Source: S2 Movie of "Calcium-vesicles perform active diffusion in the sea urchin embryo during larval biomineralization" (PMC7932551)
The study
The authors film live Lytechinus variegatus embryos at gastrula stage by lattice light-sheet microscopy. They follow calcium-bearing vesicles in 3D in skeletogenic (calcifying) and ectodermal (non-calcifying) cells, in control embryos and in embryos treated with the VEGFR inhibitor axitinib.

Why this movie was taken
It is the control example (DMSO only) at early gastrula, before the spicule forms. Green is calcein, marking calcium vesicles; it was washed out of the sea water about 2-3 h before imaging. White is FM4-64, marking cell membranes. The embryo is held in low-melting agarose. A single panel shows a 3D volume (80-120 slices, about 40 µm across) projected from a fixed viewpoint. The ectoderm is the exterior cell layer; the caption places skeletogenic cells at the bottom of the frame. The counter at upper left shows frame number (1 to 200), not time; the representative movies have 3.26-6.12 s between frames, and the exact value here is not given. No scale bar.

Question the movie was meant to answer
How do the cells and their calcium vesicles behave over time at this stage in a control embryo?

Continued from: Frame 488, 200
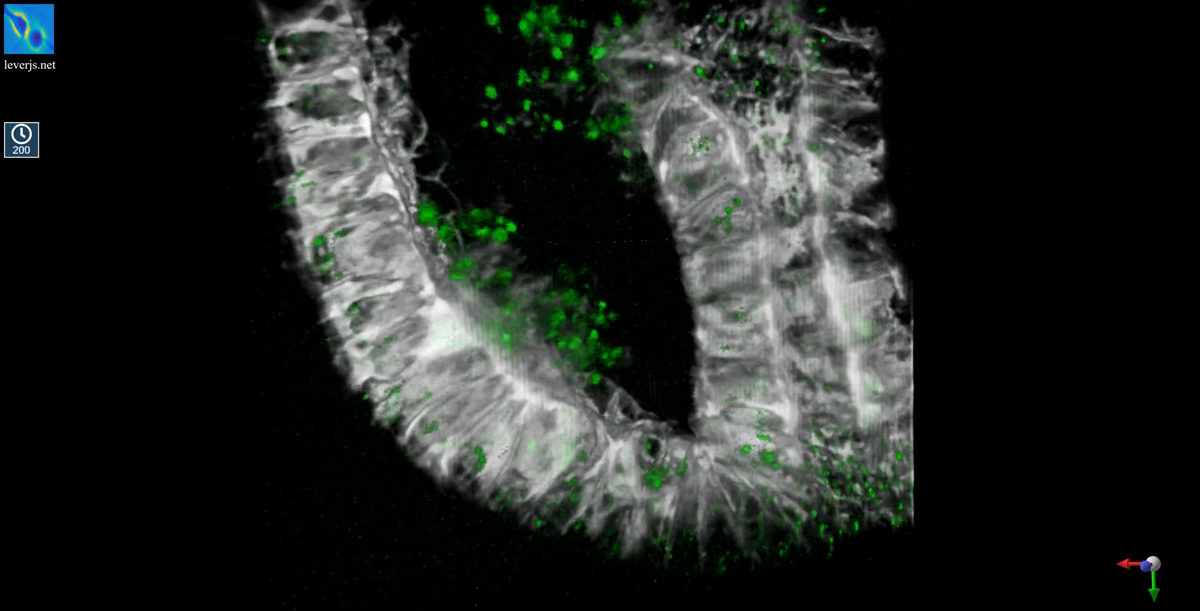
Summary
Skeletogenic mesenchyme stores calcium in vesicles before building calcite, and in this embryo mesenchymal cell movement rearranges such stores. At clock 1, calcein-labelled vesicles dot a chain of loose mesenchymal cells between the columnar ectoderm and the thick epithelium that is probably the archenteron. Over 200 time points (about 11-20 minutes at the published rates), these cells repeatedly round up, spread membrane and retract. By clock 47 the upper cell has come down onto the next cell, which is squeezed to a wedge, and has made contact with a neighbour beside the archenteron. Around clocks 72-97, that neighbour moves about a cell diameter toward the lower cell, and it gathers into a compact cluster by clock 122. By clock 147 the upper cell has collapsed onto the lower one or left the imaged depth. Between clocks 147 and 172, most likely the same neighbour touches the archenteron with a process, pulls away and returns close to its earlier place, carrying its vesicles. By clock 200, a branched process persists above the band of vesicles beside the ectoderm, and vesicles crowd the lower group. Ectodermal and archenteron cells keep their places and their vesicles. Shared rises and falls in calcein, including jumps between clocks 47 and 72 and between 122 and 147, fit display scaling rather than calcium flux. No spicule is visible.

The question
The movie answers the question partly. Mesenchymal cells are active and change shape and position, and their many vesicles make their largest displacements with the cell body, without a consistent shared direction (clocks 47, 97, 122 and 172). Some vesicles barely move: the lower cell's bright one stays within about a quarter of a cell width through clock 172. Ectodermal cells stay columnar, and their vesicles, common once the display is bright, make only short local moves (clocks 72, 172 and 200). In-plane tissue drift is far too small to explain the mesenchymal movements, but drift in depth may bring some cells in or out. The movie cannot separate active transport inside cells from whole-cell motion, or give speeds, without 3D tracking, the frame interval and a scale. Skeletogenic identity is also uncertain: the caption places those cells at the bottom, whereas the most mobile ones lie higher and could be other mesenchyme.

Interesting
1. A mesenchymal cell leaves the archenteron side, joins a cluster by the ectoderm, then goes back. This could mean that contacts are exploratory before stable fusion. I am confident of both moves and fairly sure that one cell made the round trip. Mosaic photoconversion with a skeletogenic marker would test identity and cytoplasmic exchange.

2. Large vesicles stay beside the ectoderm's basal surface while smaller ones move with their cells. They could be tethered or mature stores near future deposition sites. Of the two clearest, one persists to the end and the other is lost around clock 180, so any tethering is not permanent or the vesicle left the volume. Their role is a guess. Tracking each vesicle relative to its cell through spicule onset, with cytoskeletal inhibitors, would test this.

3. Rounded compartments appear and vanish at ectodermal apical ends, and some calcein lies around them. They could be endocytic vacuoles handling sea-water calcium, but surface folds or drift could look alike. My confidence is low. A pulse of fluorescent dextran with calcein, followed with drift-corrected 3D tracking, would show whether they internalise fluid.

